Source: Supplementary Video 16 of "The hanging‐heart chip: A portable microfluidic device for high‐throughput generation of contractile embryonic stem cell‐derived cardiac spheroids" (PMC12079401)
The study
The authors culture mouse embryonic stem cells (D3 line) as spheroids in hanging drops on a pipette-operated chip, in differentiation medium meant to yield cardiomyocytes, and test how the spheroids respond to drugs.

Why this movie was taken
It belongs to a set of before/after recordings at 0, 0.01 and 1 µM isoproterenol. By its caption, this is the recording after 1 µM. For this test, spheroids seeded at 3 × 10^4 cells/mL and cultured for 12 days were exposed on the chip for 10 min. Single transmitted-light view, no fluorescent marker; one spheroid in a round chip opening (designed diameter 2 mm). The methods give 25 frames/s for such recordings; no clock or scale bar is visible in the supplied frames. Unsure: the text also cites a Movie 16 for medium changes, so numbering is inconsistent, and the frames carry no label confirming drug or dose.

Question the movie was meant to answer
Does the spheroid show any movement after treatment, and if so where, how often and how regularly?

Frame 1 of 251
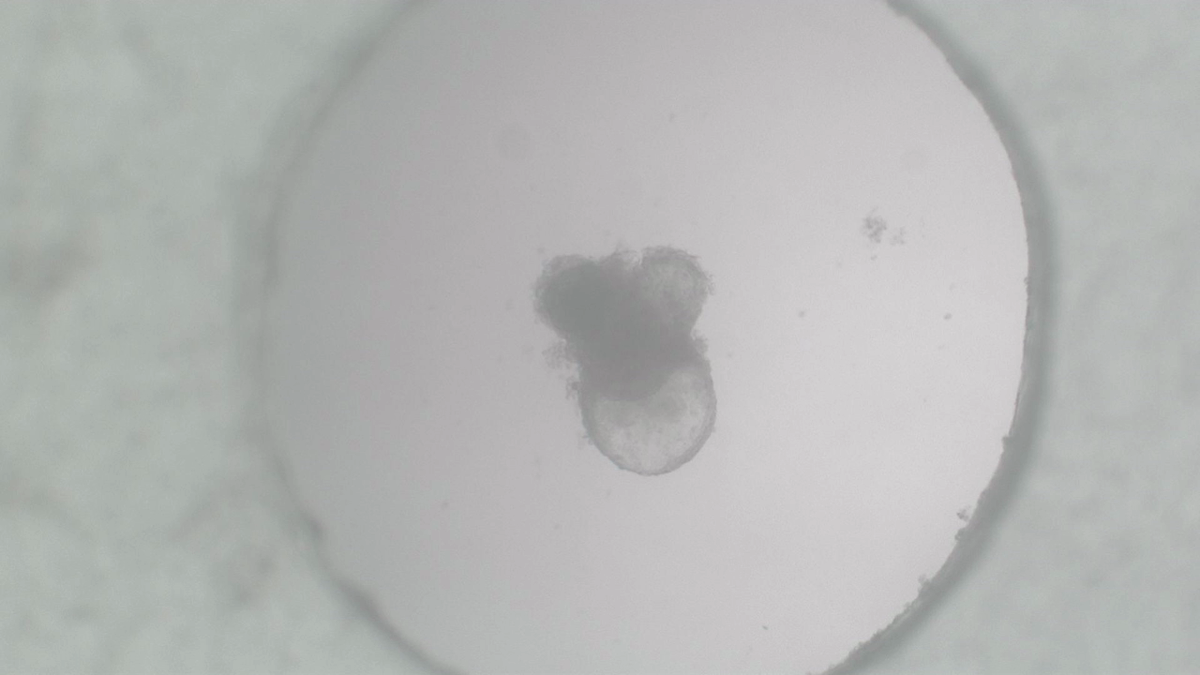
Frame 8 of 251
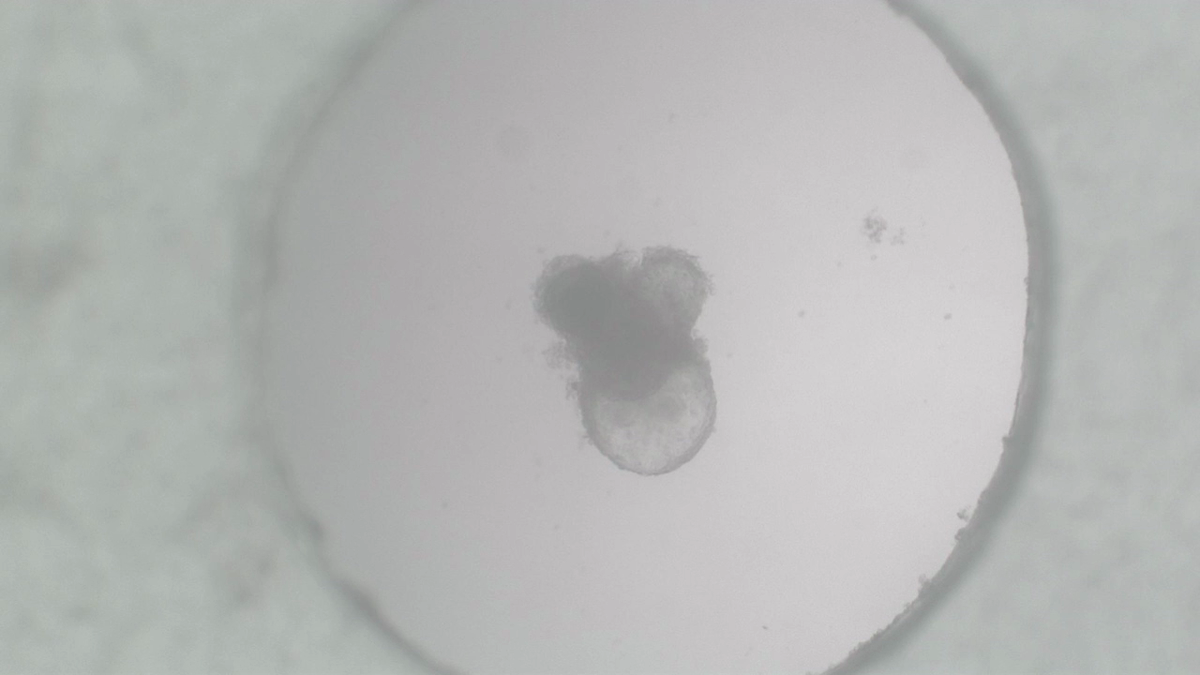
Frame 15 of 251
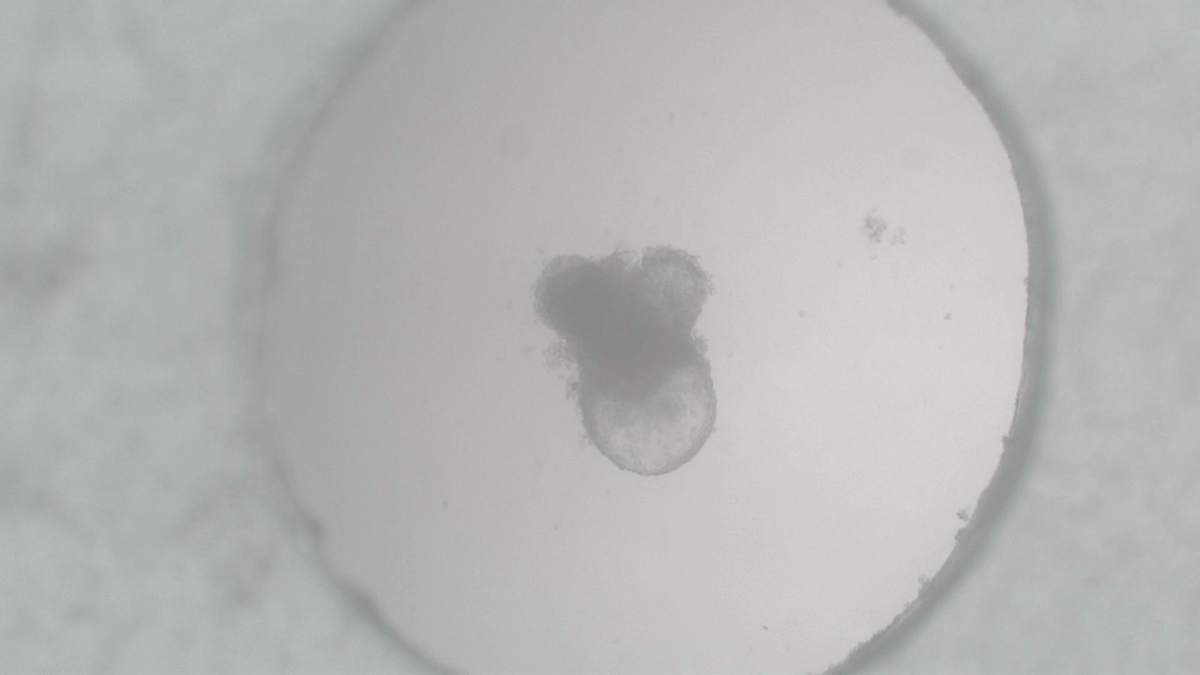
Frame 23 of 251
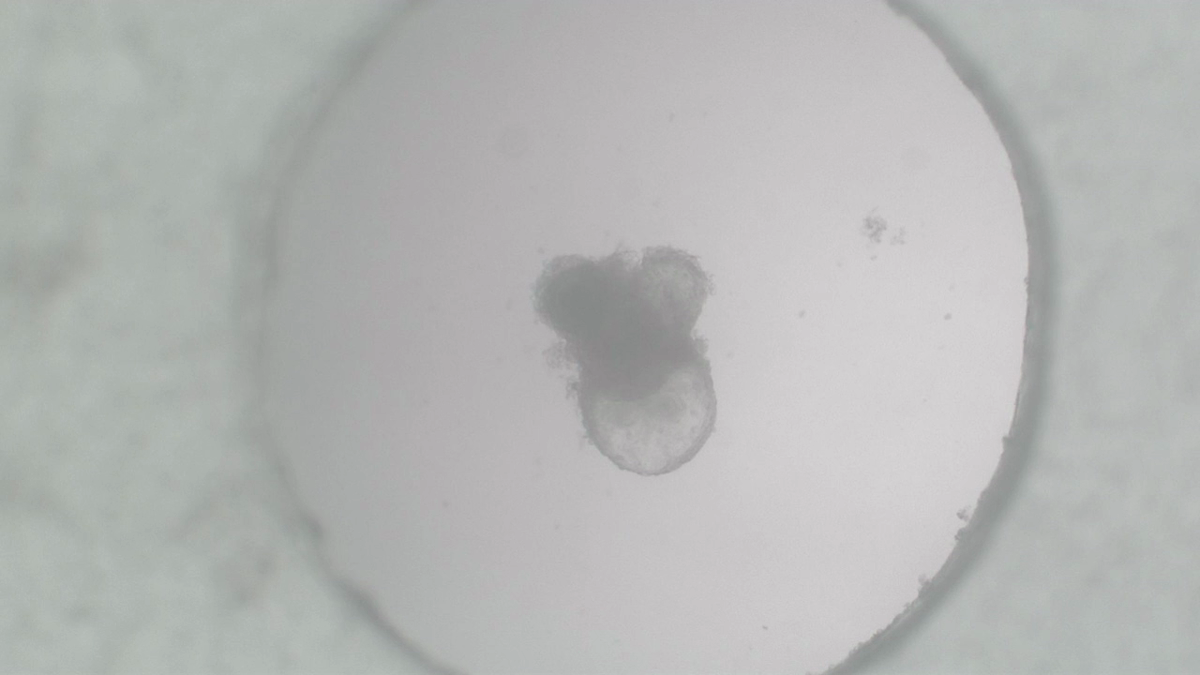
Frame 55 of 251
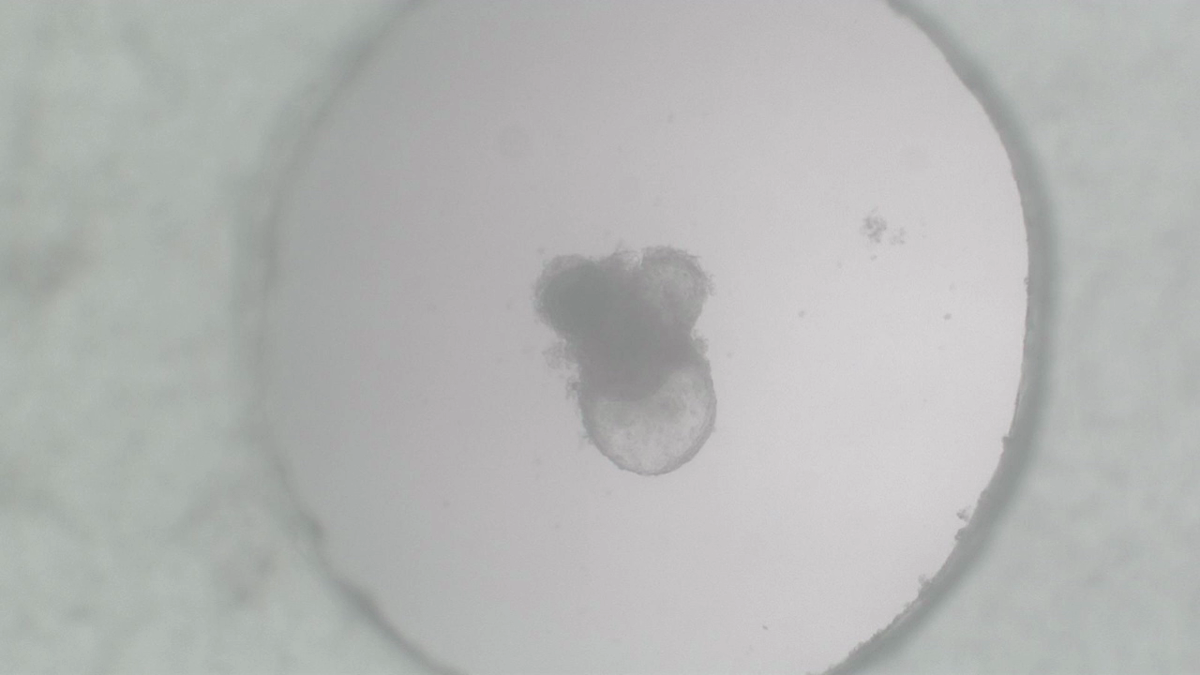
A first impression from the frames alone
A body labelled as treated with 1 µM isoproterenol beats slowly and does not match its captioned 'before' body. The movie shows a three-lobed body with five beats in 10 s (about 0.55 per second). According to the notes, the captioned partner recording shows a differently shaped two-part body, whereas the recording captioned before 0.01 µM shows what looks like this body beating at about 2.0 per second with larger movement. Established pharmacology predicts acceleration in responsive heart cells. Either files or captions were exchanged, or the body slowed strongly between recordings. If the slow recording really is the later one, the result would be a paradoxical slowing that the background does not explain. The frames cannot decide the order.

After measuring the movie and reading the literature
Mislabelled drug movie: slow beating is before treatment
A movie captioned as a heart-cell ball after a stimulant drug has the slow, uneven beat that the paper's own graph labels as before the drug, so the apparent slowing is most likely a labelling mix-up rather than biology.

No timestamp or well record is available, so the recording order cannot be proved from the pixels; it rests on the paper's own graph.

The spheroid captioned 'after 1 µM isoproterenol' does beat slowly: five whole-body twitches in 10 s, 0.55 per second, unevenly spaced. A second wall-motion readout recovers all five in the lower half and four in the upper. A one-second illumination flicker in all six movies had to be removed first.

The caption pairing is wrong in 2 of 3 pairs. Among 15 movie pairs, only three share a body: V11-V12 as captioned, V13-V16 and V14-V15. This three-lobed body reappears in V13, captioned 'before 0.01 µM', beating at 2.02 per second with about 2.6 times the motion signal. Its captioned partner, V15, is another body beating at 2.12 per second.

Figure 5a indicates the order. Its '1 µM_before' trace is sparse and uneven. Shifted by 3.34 s, four of four figure beats and four of four movie beats in the overlap coincide within about 0.01 s. Random intervals do this rarely (p from 2e-5 to 3e-4), but only three intervals are compared, they were read by eye, permutation gives 2 of 120, and at a pessimistic reading error p reaches 0.01-0.05. '1 µM_after' has 20 beats at 2.03 per second, like V13.

Among 24 assignments of the four dosed movies to panels, a one-place shift fits rates best and the captioned order ranks 21st. Numbering trouble is also seen elsewhere: Methods cite Movie 16 for medium change, listed as video 10.

Three of six movies do not support a simple movie-equals-panel rule. V14 is 13% slower than the 0.01_before panel, and the untreated V11 and V12 beat at 1.27 per second against 11 beats in 10 s plotted. The exact shift for the 0.01 µM pair is therefore inferred and weaker than the conclusion for V16.

Reordered this way, one 1 µM spheroid accelerates about 3.7-fold and one 0.01 µM spheroid about 1.3-fold. That is the expected direction for isoproterenol, reported by the paper and in human cardiac organoids (PMC5618030). The drug as cause is untested here, with one body per dose. No paradoxical slowing remains unless the figure is reversed too. The result is a caution about the captions of videos 13-16, and of low biological interest.

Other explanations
(1) Real paradoxical slowing after 1 µM (about 3%): V16 filmed after V13. For: no timestamps; three other movies do not match their panels. Against: V16's interval sequence fits 1 µM_before in 4 of 4 overlapping beats; V13 would need to be the 1 µM 'before' while Figure 5a's 'before' is slow, so the figure would have to be reversed too.
(2) Same body, but V16 is a different pre-drug or a recovery clip, and not the plotted recording (about 2% for recovery; the pre-drug version leaves the label conclusion intact). The Methods passages describe no wash-out.
(3) V13 and V16 are different bodies (<1%): outline, internal texture and rim tufts agree.
(4) Measurement artefact (flicker, duplicates, missed beats; <1%): flicker regression, duplicate removal and a second readout agree on the slow rate.

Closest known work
PMC12079401 (source; passages and Figure 5 opened): Figure 5a already plots a slow-to-fast change at 1 µM that fits V16 then V13. What differs is only the movie captions.
PMC5618030 (passages opened): nearest outside result; bright-field pixel-activity readout of cardiac organoids, isoproterenol raised rate from 30 to 40 BPM; human organoids, 100 µM, 30 min.
PMC4519109 (search opening only): isoproterenol raised rate and force in rat atria.
PMC7033479 searched for isoproterenol or isoprenaline, no match. No published correction appeared in one search.
Left as new: only the caption error, which is not biology.

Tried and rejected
Raw intensity and raw PCA were dominated by flicker. Beat-by-beat matching of V13 to 1 µM_after and V15 to 0.01 µM_after gave low RMS but is uninformative, as those rhythms are nearly regular. V14 to 0.01 µM_before fails as the same segment, RMS 0.075 s. V11/V12 fail against the 0 µM panels. Permuting the figure's intervals limits the match to 2 of 120. A search for paradoxical isoproterenol slowing found nothing relevant.

